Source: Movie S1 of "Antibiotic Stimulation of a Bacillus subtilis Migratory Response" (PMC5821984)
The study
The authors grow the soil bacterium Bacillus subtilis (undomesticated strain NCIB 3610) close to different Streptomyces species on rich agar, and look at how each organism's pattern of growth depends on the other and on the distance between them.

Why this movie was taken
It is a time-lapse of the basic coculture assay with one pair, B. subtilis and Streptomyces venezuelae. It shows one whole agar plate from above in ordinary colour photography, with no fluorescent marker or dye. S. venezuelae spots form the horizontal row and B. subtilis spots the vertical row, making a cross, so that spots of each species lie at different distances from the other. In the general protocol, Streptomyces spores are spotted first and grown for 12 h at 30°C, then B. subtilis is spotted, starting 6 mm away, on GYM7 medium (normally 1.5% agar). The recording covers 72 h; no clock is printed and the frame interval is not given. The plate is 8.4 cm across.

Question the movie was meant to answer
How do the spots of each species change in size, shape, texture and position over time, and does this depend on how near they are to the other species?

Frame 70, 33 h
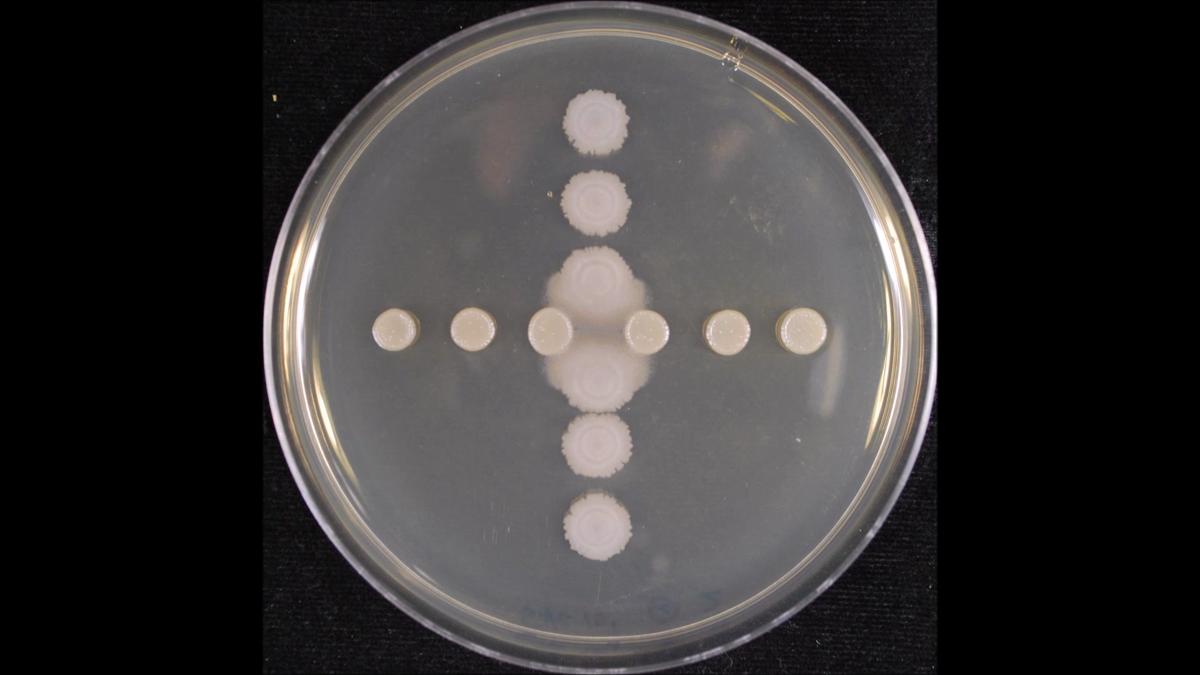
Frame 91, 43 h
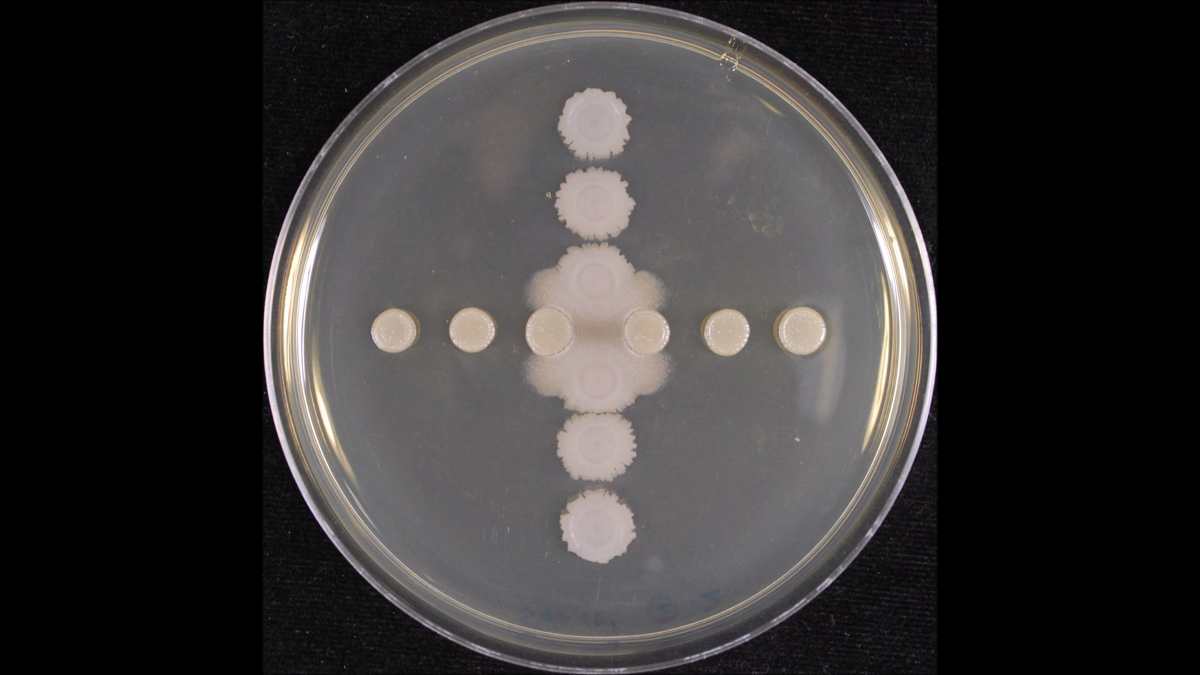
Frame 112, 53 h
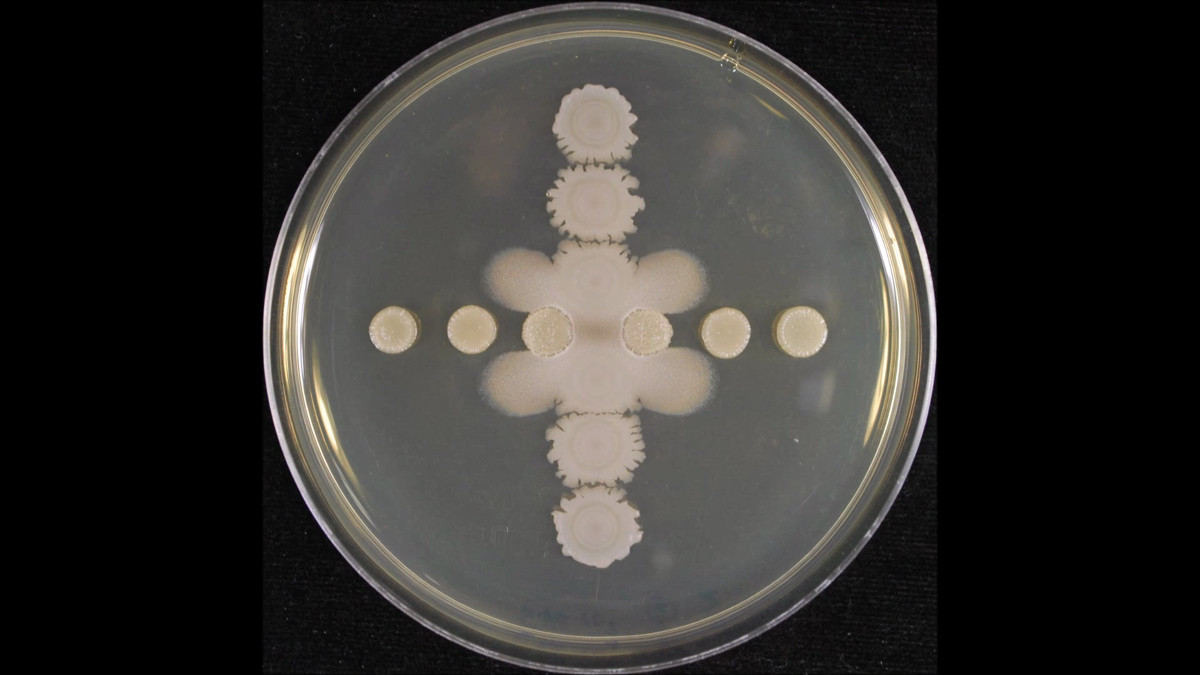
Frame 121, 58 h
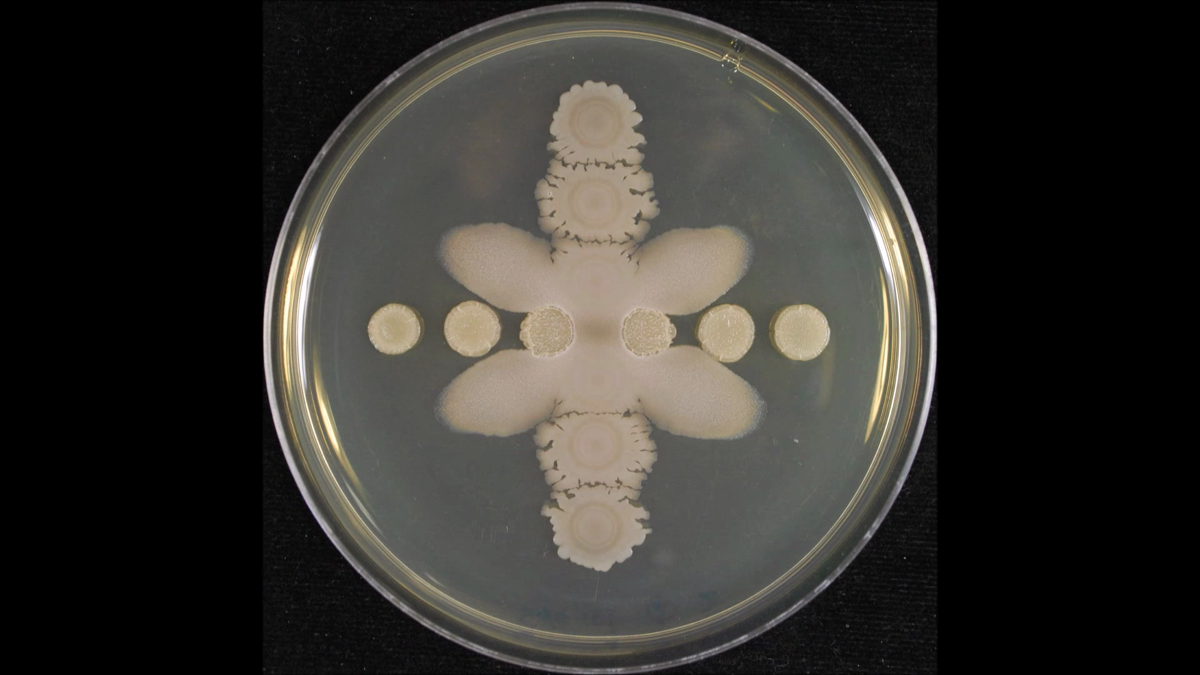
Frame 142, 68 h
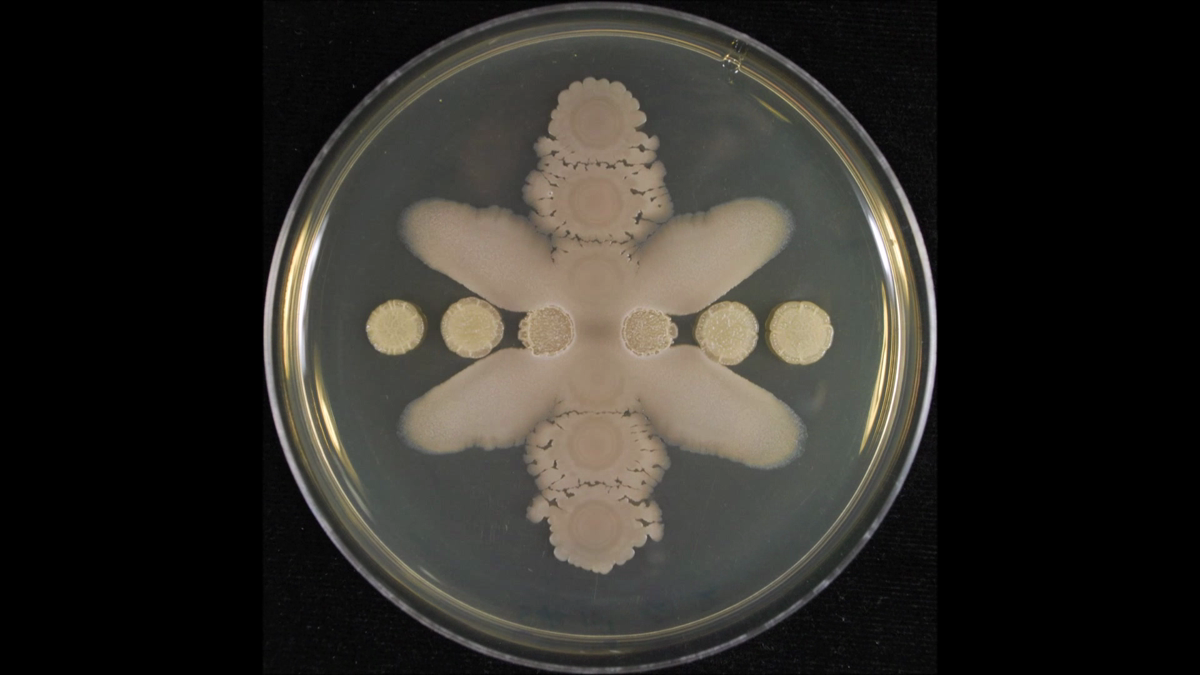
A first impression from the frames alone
B. subtilis sister fronts fuse beside S. venezuelae but stay separated by a serrated gap on the side away from it. Seen: the two central colonies' smooth aprons close their gap at about 29-33 h and become one continuous, thin sheet. The same colonies meet their second-rank sisters along a toothed line of bare agar that is still open at 72 h. All are one strain on one plate, so kin discrimination cannot explain the difference. Inference: the S. venezuelae-exposed state may change whether sister populations merge, through less matrix, a wetter surface or a more fluid front. Alternatively, fusion may reflect earlier meeting on less depleted agar. The notes treat the gaps as local depletion and do not compare the two kinds of meeting.

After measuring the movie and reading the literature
Exposed sister colonies join; unexposed ones only abut
On one plate, the single pair of Bacillus colonies that met between antibiotic-making Streptomyces spots ran together into one visible sheet, while all four same-strain meetings away from those spots kept a fine toothed line; a likely but untested reason is that only the exposed edges had switched to sliding growth.

No plate here compares sister colonies meeting with and without the inducer at matched spacing, and no label reports mixing. What follows is a confirmed pattern with an inferred cause.

The pattern is real. Between the inner S. venezuelae spots the two central B. subtilis colonies close a gap of 20 px (frame 52) to zero by frame 70, about 33 h, and from frame 76 no column falls below halfway between agar and colony. That is 1 of 1 exposed meetings. The junction stays a dimmer, even band. All 4 of 4 other sister meetings carry a toothed dark line. At 72 h, 44-56% of columns are open in three; the fourth is down to 9%, though still visible as a broken line.

One of those four is a partial natural control. The lower central colony sits closer to its neighbour (66 px against 104 px between central hubs). That gap is 3 px by 27 h, before the central pair closes, then stalls. Age at meeting alone is a poor explanation, but closer hubs could mean stronger depletion.

The second movie offers a simple account. A lone untreated colony, with no neighbour, grows a lobed rim and traps bare clefts; the colony on 0.3 ug/ml chloramphenicol has no internal clefts from frame 130 (one colony each). Toothed lines may then be ordinary rims abutting, and joining may be two sliding sheets running together. I hold this at about 65%.

Several results count against it. Exposed fronts were not smoother before contact by a thresholded edge. At frames 80-100 of movie S2 the drug colony was the less circular one, with slightly more holes at frame 100. At 2 uM drug the rim is toothed. In Fig 1A some smoother-flanked outer colonies still show a line. Sliding lobes form a dotted seam against second-rank flanks in 4 of 4 contacts, though one side of each is non-sliding.

The nearest opened paper, PMC8522905, used the same strain: a sister gap at 48 h closes by 96 h without antibiotic, and merged-looking sisters only abut under confocal. Gap versus apparent merging is thus known; what is left is its side-by-side dependence on facing an inducer, on one plate.

The source text I read does not compare the meetings. Its stills show a joined centre on 3 of 3 wild-type S. venezuelae plates examined, with lined outer meetings clear on one. Fig 7A draws the central pair as one body; Fig 7B does not clearly draw the outer line.

Verdict: a real but small contrast, most simply a consequence of reported sliding. Labelled sisters at matched spacing, with and without drug, would decide.

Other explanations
1. Earlier meeting on less depleted agar (about 15% as main cause). For: 3 of 4 unexposed lines met late. Against: 1 of 4 was at 3 px by 27 h, before the central pair closed near 33 h, and stalled. That is one line, and its hubs are closer (66 against 104 px), so local depletion could be stronger. Age alone is disfavoured; local nutrient level is untested.

2. Mutual growth arrest at unexposed lines (sibling demarcation, iron or nutrient limit), overridden by sliding (about 40% as a contributor, compatible with the main explanation). For: the gap stalls then slowly resolves, as for NCIB 3610 on MSgg in PMC8522905; lines persist between smoother-flanked colonies in Fig 1A. Against as full account: clefts form with no neighbour.

3. Exposure changes true mixing or adhesion between sisters (about 10%). Untestable without labels; PMC8522905 saw merged-looking sisters only abut.

4. Kin discrimination: excluded by design, as all spots are one strain.

5. Artefact (below 3%). Drift was at most 2.7 px in the frames checked; darkening affects all lines and lowers late contrast, so late open fractions are approximate. A central gap under about 0.13 mm cannot be excluded.

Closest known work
Nearest: PMC8522905 (opened), Comment on 'Rivalry in Bacillus subtilis colonies'. Same strain NCIB 3610, 1.5% agar, 30 C, labelled isogenic sisters: a demarcation gap at 48 h (10 mm spacing) disappears by 96 h, and macroscopically merged sisters (5 mm) only abut under confocal. Differs: MSgg, no antibiotic or Streptomyces.

LEFT AS NEW: only that, on one plate, the side facing a Streptomyces inducer joined while sides facing away did not, including one meeting at a similar time.

PMC5821984 (source, opened): induced sliding and edge change; the joined centre is pictured.
PMC8857193 (passages read): self and kin swarms merge, non-kin form boundaries; flagellar swarming on 0.7% agar.
PMC10983992 (passages read): later work on chloramphenicol-mobilised colonies; no sister-meeting result in the passages returned.
Abstracts only: PMC6613138 (pulcherrimin/iron growth arrest), PMC4403855 (sliding by van Gogh bundles), PMC11896636 (sibling demarcation in Bradyrhizobium).

My searches returned no paper testing sister-colony joining under sub-inhibitory translation inhibitors.

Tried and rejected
Meeting time as the whole explanation: disfavoured by 1 of 4 unexposed lines. Toothed structure as a special product of meeting: rejected, since clefts form inside a lone untreated colony, 1 of 1. Smoother exposed fronts before contact: measured, came out against. Hole fraction and circularity as an early separator of treated and untreated: came out against at frames 80-100, held from frame 130. epsH and srfAA as a fusion test: colonies never meet. Duplicates and drift as cause: rejected.

